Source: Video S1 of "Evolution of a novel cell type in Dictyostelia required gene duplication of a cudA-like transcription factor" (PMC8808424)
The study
Dictyostelium amoebas gather when starved and form a multicellular structure that develops into a fruiting body, a process called culmination. The authors trace the evolutionary history of a family of transcription factors, knock out individual genes and examine development in the mutants.

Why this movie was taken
It follows culmination in the D. discoideum mutant cdl1a− (cdl1a gene deleted by homologous recombination in strain AX2). A small piece of agar carrying one early culminant was placed in mineral oil to prevent drying and imaged with a dissecting microscope. There is a single greyscale panel with no fluorescent marker or stain, so brightness does not report any gene or cell type. There is no wild-type control in the file. The methods state one image per minute for 12 h; the file has 600 frames. No clock or scale bar is visible in the frames supplied.

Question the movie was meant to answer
How do the shape of the structure and the positions of its parts change during culmination when cdl1a is missing?

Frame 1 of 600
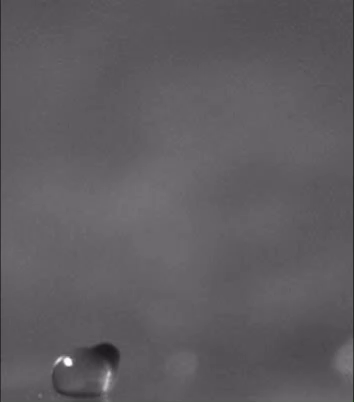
The cdl1a− culminant is at the start of fruiting-body construction: a compact, rounded body sits on the agar with a blunt dark lobe at one upper shoulder, and no stalk or raised spore mass is visible. The lobe is probably the tip, though the glossy, lens-like part beside it could partly be a trapped bubble or droplet, so I would not assign regions from shading alone.

In wild-type D. discoideum, starved amoebas build this structure without needing growth. The tip organises the rest, partly through cAMP signalling. Prestalk cells at the tip enter a cellulose tube from the top, move down it, then swell with vacuoles, lay down cellulose walls and die as stalk. Adding cells at the top lengthens the stalk, while the prespore mass is carried up it and its cells encapsulate as spores. Other prestalk-like cells form the upper and lower cups around the spore head and the basal disc that anchors the stalk.

The movie asks which of these movements survive without the transcription factor Cdl1a: whether the tip rises, a stalk extends, and the prespore mass climbs with it. Only shape and position can answer, since no marker identifies cell types, and there is no wild-type control here.

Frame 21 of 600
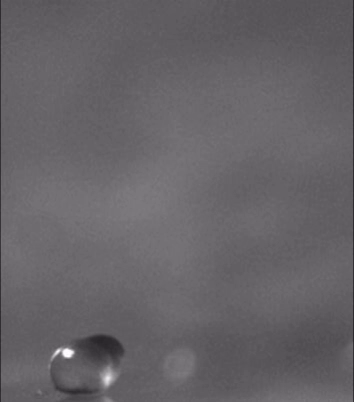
The cdl1a− cell mass is rounding up and rising slightly, but its tip has not yet drawn out. The blunt lobe gradually broadens across the top and leans outward past the flank, filling the notch that set it apart from the body. The summit rises more than the base does, while the out-of-focus neighbour hardly shifts, so most of the gain is a taller body rather than drift of the view.

Cells are probably moving upward within a cohesive, sheath-bound mass. A slow roll of the body or a change in how it sits in the oil could give a similar outline. The lobe and the glossy part now share one smooth contour and move together, which makes a separate trapped bubble less likely.

No stalk shows below the mass. A stalk tube could already be starting inside, as in wild-type early culmination, but this view cannot reveal it. So little change this early is not evidence of a mutant defect.

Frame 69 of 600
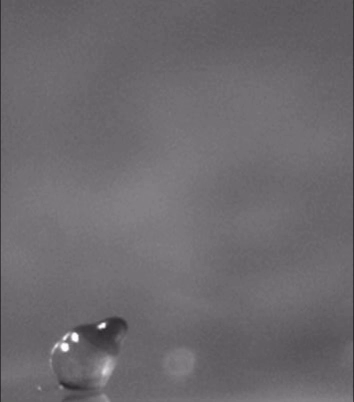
The cdl1a− culminant is now drawing its tip out, so the lobe named as a probable tip earlier is behaving like one. The broad lobe first sharpens at its outer corner, then turns up into a beak with a shallow saddle behind it. After that, the beak thickens and lifts steadily, pulling the upper body into a slanted cone. This new concave contour argues against a simple roll of the body as the whole explanation.

Cells are probably streaming from the upper body into the tip. In wild type, prestalk cells move toward cAMP released by the tip while the slime sheath confines them, so the mass lengthens rather than spreads. Tip extension evidently does not strictly require Cdl1a, though without a control its rate and slant cannot be judged.

The bulky lower mass, probably mostly prespore cells, still rests on the agar with no stalk visible beneath it. The tip is therefore rising ahead of any clear lifting of the spore mass.

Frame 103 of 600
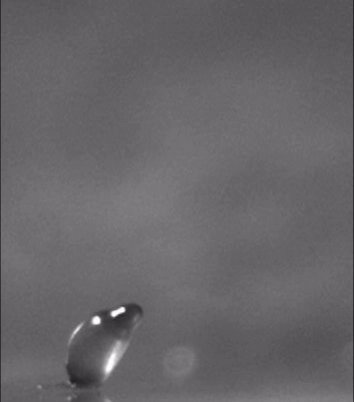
The cdl1a− culminant is remodelling its whole body into a slanted finger, in two phases. First the tip climbs almost straight up; then its rise slows and it swings outward, while the opposite flank draws in by a similar distance. The bulge narrows, the saddle behind the tip fills out, and the rear edge of the base pulls inward. The neighbour barely moves, so this is not drift of the view.

The lower mass, probably prespore-rich, is now likely being drawn along behind the tip. In wild type, chemotaxis toward tip-derived cAMP, cell adhesion and the confining sheath produce this kind of lengthening. Tilting of an unevenly loaded body could explain much of the later swing, but not the earlier rise or the narrowing.

The base still rests on the agar and no stalk is exposed, so the spore mass has been reshaped but not lifted. Without a control, the lean cannot be called a mutant effect.

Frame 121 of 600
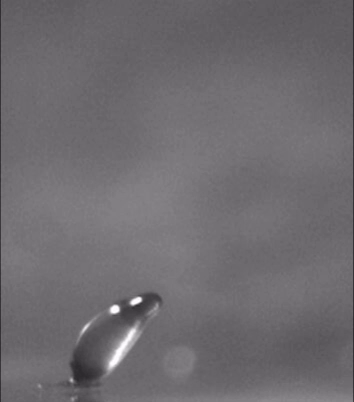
The cdl1a− culminant is still lengthening along its slanted axis. Its tip moves steadily outward and, more slowly, upward, while the foot stays nearly in place on the agar. The distance from foot to tip grows by nearly a fifth, so tilting alone cannot explain this advance, although the axis also leans a little further. The earlier emphasis on tilting therefore needs to be reduced.

The rear flank draws in and follows the tip, and a shallow hollow under the tip begins to set it off from the bulkier body. Cells are probably still moving forward within the sheath, lengthening the mass without growth. The darker front could be prestalk tissue, but without a marker its shading cannot establish that.

The broad lower mass, probably prespore-rich, still reaches the agar and no stalk is exposed. The tip and body are thus extending together, and the spore mass has not yet separated from the base. A return to slug-like migration could also give a leaning finger, but the fixed foot offers no support for it so far.

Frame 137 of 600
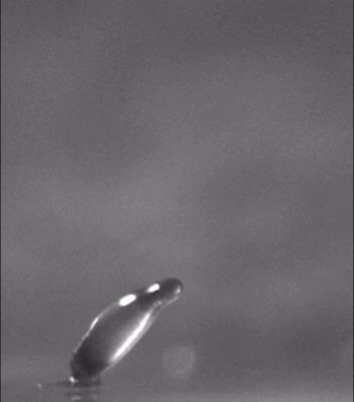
The cdl1a− culminant is still lengthening, and its front is now becoming a distinct finger-like tip. The tip advances steadily outward and upward, adding roughly another fifth to the foot-to-tip distance while the foot stays in place. The hollow beneath the tip deepens into a neck, and the front bends flatter than the body axis. The body behind slims, so existing cells are probably being redistributed along the axis rather than new material being added.

Prestalk cells probably make up this narrow front, with the prespore-rich mass tapering behind it. The small irregularities that appear under the neck and along the lower rear flank could be sheath wrinkling as the surface is bent and drawn forward, or cells at the surface; this view cannot distinguish them.

The mass still reaches the agar, with no stalk exposed. Tip shaping and elongation therefore proceed without Cdl1a, but spore-mass lifting is not yet tested. The anchored foot still gives no support for slug-like migration.

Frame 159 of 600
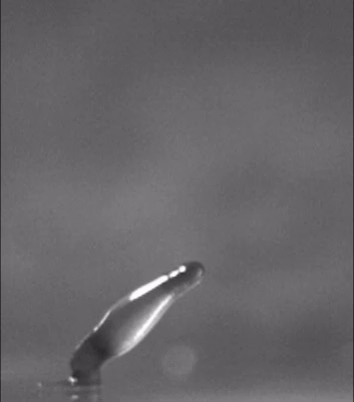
The cdl1a− culminant is beginning to shift its bulky middle away from the agar, so lifting of the probable prespore mass is now starting to be tested. The lower flank, which ran almost straight to the base, becomes a belly that ends in a notch above a short, dark foot. The opposite flank gains a shallow hollow too. The foot stays anchored while the tip advances steadily, adding about another fifth to the foot-to-tip distance.

Cells in the body are probably moving forward together, leaving a narrower column behind. In wild type, prestalk-like cells left at the rear form the basal disc and contribute to the lower cup, so the foot could contain such cells around an early stalk. Its darkness alone could be optical, but the notched outline is a real change in shape.

The foot is still thick and no bare stalk shows. Stretching and drainage of the rear could therefore explain the notch without stalk-driven lifting.

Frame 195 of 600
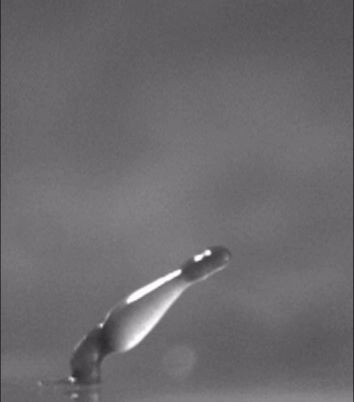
The cdl1a− culminant is now sorting itself into three visible parts: a blunt finger-like tip, a tapered middle mass and a thick foot column. The tip keeps advancing, but the foot-to-tip distance grows by just under a fifth over a longer interval than the last, so elongation has slowed. A shallow constriction now marks where tip meets middle. Because it coincides with the shading boundary, it strengthens the guess that this front is prestalk tissue, without proving it.

The middle mass, probably prespore-rich, moves unevenly. Its front follows the tip, whereas its rear belly shifts forward only about a third as far, so the mass is mostly being stretched rather than lifted bodily. The notches on both flanks sharpen, so the foot is becoming a separate part, perhaps of rear prestalk-like cells around an early stalk.

The foot stays broad and no bare stalk shows, so lifting remains slight. Without a control, neither the slowing nor the lag can be called a mutant defect.

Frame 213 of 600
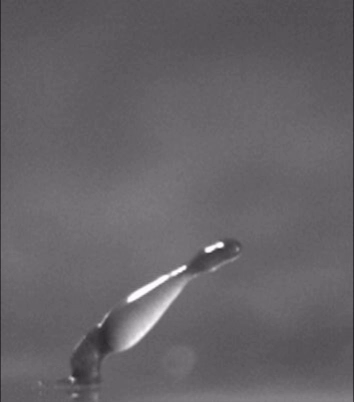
The cdl1a− tip keeps pulling ahead while the rear of the culminant now stands almost still. The tip moves steadily outward and upward, adding about 7% to the foot-to-tip distance. The dark front section itself lengthens by roughly a tenth, and the constriction behind it tightens and shifts forward only slightly. The rear belly and the notches above the foot stay essentially in place.

Prestalk cells probably make up this advancing front, with the tapered, probably prespore-rich mass being drawn thinner just behind the neck rather than carried upward. This strengthens the earlier reading of uneven movement: extension is now concentrated near the tip. Weak following by the prespore cells could explain it, but so could a temporary pause while an internal stalk is built, since a tube inside the mass would not show.

The foot stays broad and no bare stalk appears, so lifting made no visible progress. Without a control, this lag cannot yet be assigned to loss of Cdl1a.

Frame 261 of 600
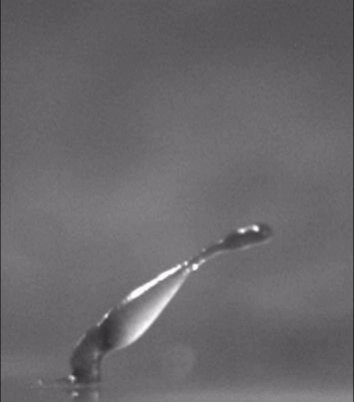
The cdl1a− tip is pulling away from the middle mass, leaving a thin connecting strand between them. The tip advances steadily, adding about 17% to the foot-to-tip distance, and almost all of this gain lies in the dark front section, which lengthens by about half. The front end of the middle mass stays nearly in place. The earlier idea of thinning behind the neck needs correcting: the rear of the front section itself is being drawn out, while its blunt end slims.

Prestalk cells probably keep moving forward and may be building stalk within this strand, while the probable prespore mass fails to follow. Its longer standstill makes a brief pause less likely and weak coupling to the tip more so. Passive stretching of cells and sheath could also produce the strand, and the small beads at the junction may be sheath folds or stranded cells.

The foot remains thick, with no bare stalk below the mass. Tip advance and spore-mass lifting are therefore visibly uncoupled here, although linking that to Cdl1a requires a control.

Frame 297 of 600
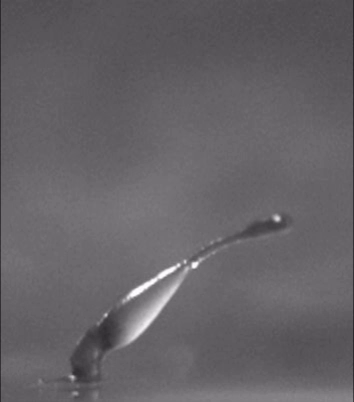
The cdl1a− tip is probably spending its own cells to lengthen the strand behind it, while the middle mass stays put. The tip advances steadily, adding about 9% to the foot-to-tip distance. All of this gain lies beyond the beaded junction, where the dark front section lengthens by about a quarter. As the strand grows, the blunt end becomes shorter and slimmer, so material is being transferred rather than gained.

The strand keeps a fairly even width and a gentle arch, instead of thinning steadily at one point. Small beads still line its first part, perhaps sheath folds or cells left on its surface. The even width favours prestalk cells laying down a stalk tube over purely passive stretching, although cellulose is not visible here and a sheath-bound cell column could look similar.

The probable prespore mass neither climbs the strand nor changes outline, and the foot is still thick. This further weakens the idea of a brief pause and strengthens that of weak coupling to the tip. Without a control, its dependence on Cdl1a remains unproven.

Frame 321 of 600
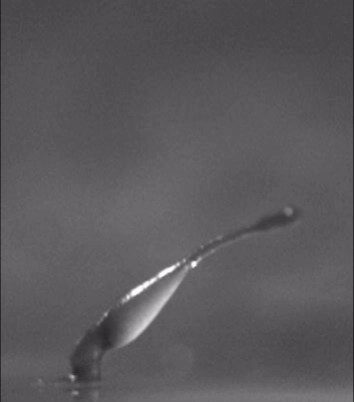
The cdl1a− tip is still extending the strand behind it, and the new length is being added mainly near the advancing front. The tip moves steadily outward and upward, adding about 4% to the foot-to-tip distance, perhaps a little more slowly than before. The beaded junction and the small irregularities along the first part of the strand hold their positions, while the rear shoulder of the blunt end moves forward with the tip.

Even stretching of the strand should have carried those irregularities forward, so their stillness further favours growth at the tip. In wild type, prestalk cells enter the stalk tube at its apex and the finished part stays put below, and the same is probably happening here. A sheath or cell column left behind by the moving tip would also stay in place, so stalk cannot be confirmed.

The blunt end keeps nearly the same bulk over this interval, so any loss of its cells into the strand is too small to see. The probable prespore mass and thick foot are unchanged, so the lack of lifting simply persists.

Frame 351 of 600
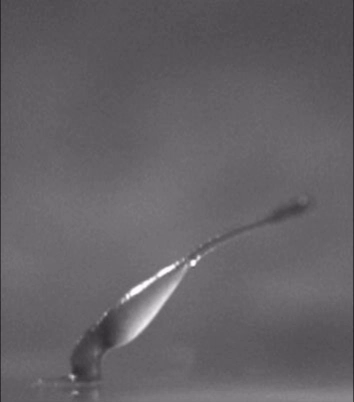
The cdl1a− tip is still building the strand forward, probably from cells it already holds. It moves outward and upward at a nearly even pace, adding about 7% to the foot-to-tip distance over a slightly longer interval, so the slowing suggested earlier is not supported. The beaded junction stays nearly fixed while the rear shoulder of the blunt end advances with the tip, again placing the new length near the front.

The newest strand, just behind the blunt end, looks fainter and perhaps thinner than the older part. In wild type, stalk width partly reflects how many prestalk cells enter the tube, so a dwindling supply could explain a taper, as could local stretching. The blunt end itself shows no clear loss of bulk. It is drifting out of focus, however, which would hide a small loss and could also mean its true advance is underestimated.

The probable prespore mass and thick foot do not visibly follow. Continued tip extension without following makes a brief pause still less likely, but this file cannot separate weak prespore movement from poor tip signalling or adhesion.

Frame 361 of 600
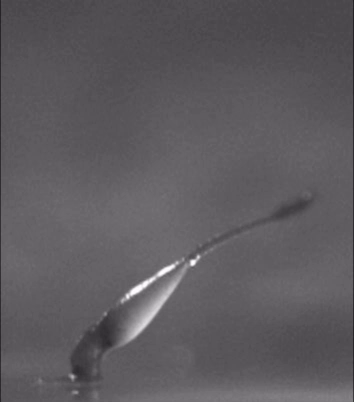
The cdl1a− tip continues to extend the strand at about its earlier pace, with no sign yet that its cell supply has run out. The foot-to-tip distance grows by about 2% over this short interval. The rear shoulder of the blunt end moves forward with the tip while the beaded junction stays fixed, so the new length again lies near the front, probably where prestalk cells are entering a stalk tube.

The blunt end now points slightly more upward than the strand just behind it. The tip cells may be steering the newest part onto a steeper course, but slight bending of the flexible strand would look similar. The tip is still out of focus, so any loss of its cells cannot be measured.

The probable prespore mass keeps its outline and does not enter the strand, and the foot remains thick. The separation between tip advance and spore-mass lifting therefore persists without new evidence for its cause.

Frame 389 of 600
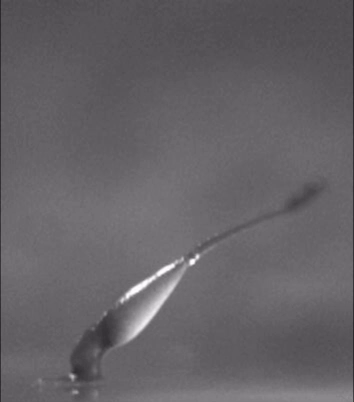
The cdl1a− tip keeps extending the strand at a nearly even pace, and its newest course is turning upward. The foot-to-tip distance grows by roughly 5–6%, with the rear shoulder of the blunt end advancing almost as far as its front. The beaded junction stays fixed, so prestalk cells are probably still adding stalk near the apex.

The blunt end swings further upward, while most of the older strand keeps its course. This favours steering by the tip over bending of the whole strand. In wild type, culminants rise away from surfaces partly by responding to ammonia that they release; a similar response is possible here, but so is local flexing of the soft newest section. The blunt end is more defocused, so its apparent breadth cannot show whether its cells are running out.

The probable prespore mass neither enters the strand nor leaves the thick foot. Sustained tip growth therefore still fails to bring the mass upward, though without a control the mutation cannot be named as the cause.

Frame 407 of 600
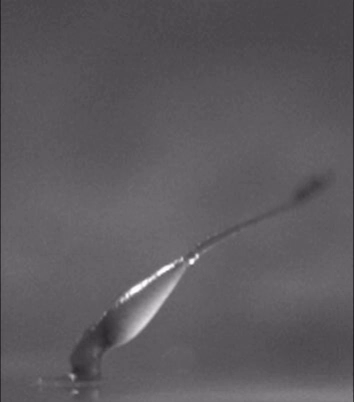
The cdl1a− tip keeps laying strand behind it at close to its earlier pace, adding about 3% to the foot-to-tip distance over this shorter interval. The rear shoulder of the blunt end advances at least as far as its front. The tip cells are therefore probably still passing into new stalk without being replaced, although the blurred outline makes any shortening of the blunt end uncertain.

The older strand and the beaded junction hold their positions, while the newest section follows the slightly steeper line that the tip had already taken. This modestly supports steering by the tip, whose new direction is retained as strand is added, over temporary flexing of a soft end.

The probable prespore mass shows no movement onto the strand, and its foot stays thick. Its tapered outline is also stable, so the tip is not visibly pulling it forward. The two parts remain linked but mechanically almost independent; whether missing Cdl1a causes this cannot be judged here.

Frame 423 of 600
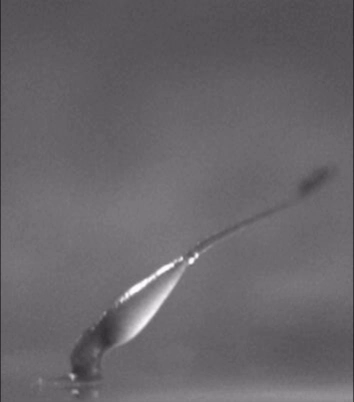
The cdl1a− tip is still moving off the strand it leaves behind, with no sign of slowing. It covers about as much path per frame as in the preceding intervals, while its course steepens to nearly 60° above the agar; the foot-to-tip distance grows by about 3%. The rear shoulder of the blunt end moves forward at least as far as its front, so prestalk cells are probably still entering new stalk. The blunt end looks a little shorter and more compact, which fits a supply that is being used, though defocus prevents a firm measure of cell loss.

The newest strand is thin and rises more steeply toward the tip. The older strand tilts upright by only a fraction of the tip's movement, and the beaded junction hardly shifts. This again fits growth at the apex along a course set mainly by the tip.

The probable prespore mass and thick foot keep their outlines, so continued strand growth still produces no lifting. The frames add nothing that would separate weak tip signalling from a poor prespore response.

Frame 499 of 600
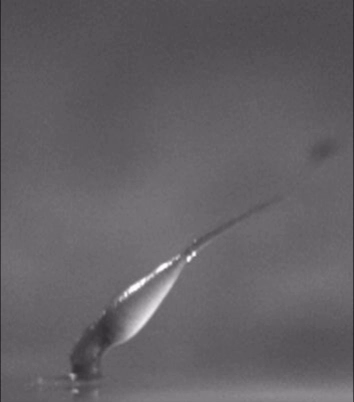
The cdl1a− tip is still climbing but has slowed, and its course has turned to almost straight up. It now covers about a third less path per frame than before. The foot-to-tip distance understates this advance, because the tip moves increasingly across the line from the foot. The rear of the blunt end advances further than its front, leaving a shorter, rounder remnant. Its total darkness roughly halves while that of the older strand does not change, which fits prestalk cells still passing into stalk. Defocus can also weaken it, so a falling cell supply remains only a probable reason for the slowing.

The newest strand becomes very faint behind the tip, but a thin line can still be traced to the remnant, so the tip has not visibly detached. This section is probably thin and out of the focal plane. The older strand tilts upright by two to three degrees and straightens, so bending contributes to the rise, though too little to account for all of it.

The probable prespore mass still keeps its tapered shape on the thick foot. Stalk building probably continues without visible lifting of the mass, although this file cannot identify the cause.

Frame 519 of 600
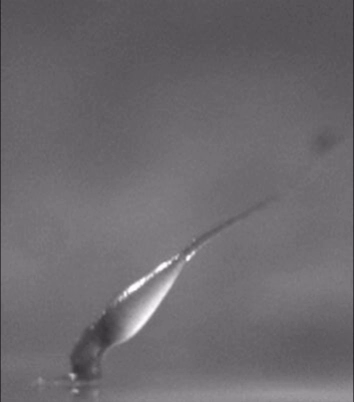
The cdl1a− tip is still rising, now almost straight up, at the same reduced pace it had already reached, so its cells have probably not all passed into stalk. The foot-to-tip distance grows by about 2%. The remnant looks slightly fainter, but it is so defocused that its remaining cells cannot be judged.

The older strand keeps tilting slowly upright, rising about a quarter as far as the tip, while the tip climbs gradually and without a jump. This favours continued extension at or near the apex over bending of the whole strand, although flexing of the faint newest section could contribute. A very thin line still joins the older strand to the remnant, so the tip remains attached as far as can be seen.

The probable prespore mass, beaded junction and thick foot hardly move. The mass has still not climbed the strand, and nothing here distinguishes poor tip signalling from a weak prespore response.

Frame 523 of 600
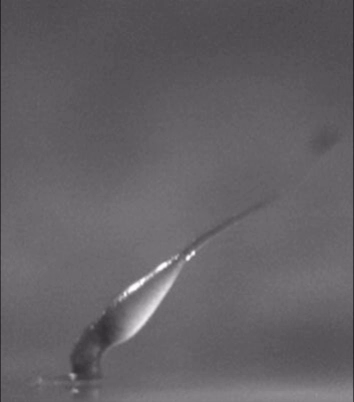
The cdl1a− culminant does not visibly change over these few frames: the tip remnant, older strand, probable prespore mass and thick foot all hold their positions. At the tip's recent pace, so short an interval would add too little strand to see through the blur, so this is not evidence that stalk building has stopped.

The very faint line from the end of the visible strand to the remnant persists. It is probably the newest, thinnest stalk lying out of focus, and it keeps the tip linked to the older strand. The probable prespore mass still shows no movement onto the strand.

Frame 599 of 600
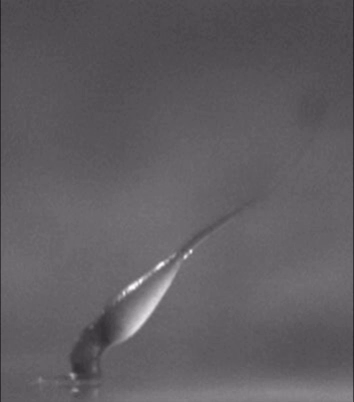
The cdl1a− tip is still lengthening its thin strand as the film ends. It keeps rising at an unchanged slow pace while swinging back over the foot, adding about 4% to the foot-to-tip distance. The faint line to the remnant can still be followed, now as a steep curve, so the tip remains attached. The distance from the beaded junction to the remnant grows by about 7%, which suggests prestalk cells are still adding stalk, although tilt in depth could contribute. The older strand steepens by another four degrees or so, so pivoting and bending explain part of the backward swing. The remnant spreads with defocus but shows no clear further loss, so how many cells remain is unknown.

The probable prespore mass keeps its tapered shape on the thick foot; it leans slightly more upright with the strand, so its front end shifts backward, not up the strand. In this culminant, tip extension and probable stalk formation proceed without Cdl1a, but spore-mass lifting does not follow. A fault in tip signalling, prespore response or adhesion could explain that, and only a wild-type control could tie it to the mutation.

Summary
In normal culmination, tip cells organise the mass and enter a cellulose tube as stalk, while the prespore mass climbs and forms spores. This cdl1a− culminant performs only part of that sequence. Times are frame numbers because the interval per frame is uncertain.

A compact mound (frame 1) draws out a tip by frame 69 and becomes a slanted finger with a neck by frame 137. By frames 159–195, notches separate a tapered middle mass, probably prespore-rich, from a thick foot. The middle mass shifts forward slightly, then stalls around frame 213.

From frame 261 the tip leaves a narrow strand, probably stalk. Its older irregularities stay put while the tip advances, so prestalk cells are probably adding length near the apex. The tip turns upward after frame 361, slows by about a third between frames 423 and 499, then keeps that pace to the end, joined to the strand by a very faint line. Mass and strand pivot slowly upright on the foot, by about four degrees at the junction between frames 261 and 599. Foot-to-tip distance increases six- to sevenfold overall. The middle mass never climbs the strand.

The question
The movie partly answers the question. It clearly shows the shape changes: mound to finger (frames 1–137), then three parts (frames 159–195), then a tip on a lengthening strand ahead of a mass that only pivots (frames 261–599). Comparing frames 297, 407 and 599 is most telling: the tip travels far while the mass keeps its tapered outline on the thick foot.

In this culminant, tip extension and probable stalk formation proceed without Cdl1a, but spore-mass lifting fails within the film. Without a wild-type control, replicate or cell-type marker, the movie cannot tie this to cdl1a, confirm which cells are prespore, or show whether spores form.

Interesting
1. The beaded junction moves less than a tenth as far as the departing tip, and backward rather than up the strand (frames 261–407). In wild type, upper and lower cup cells play a crucial role in raising the spores [PMC2726288], so cells at this border may be missing or faulty, or fail to follow the tip or grip the stalk. The uncoupling is clear; the cause is a guess. Prestalk, upper-cup and prespore reporters, wild-type mixing and a cAMP chemotaxis assay would test it.

2. The blunt tip loses bulk as the strand first forms (frames 237–297), then shows no clear loss until frame 423; its later fading may be cell loss or blur. The newer strand is fainter, perhaps thinner. Normally, cells from behind can replenish the prestalk pool, so that supply may be cut off. Confidence in the taper is low to moderate. Cellulose staining and tracking labelled cells in focused stacks would test it.

3. The tip's course turns from about 35° above the agar near frame 361 to vertical by about frame 510, far more than the older strand tilts, so it may still steer itself, perhaps by ammonia, as suggested for another mutant that turns upward late [PMC2726288], or by oxygen gradients. Confidence is low, since flexing and tilt in depth contribute. Imposed gradients and two-angle imaging would test it.

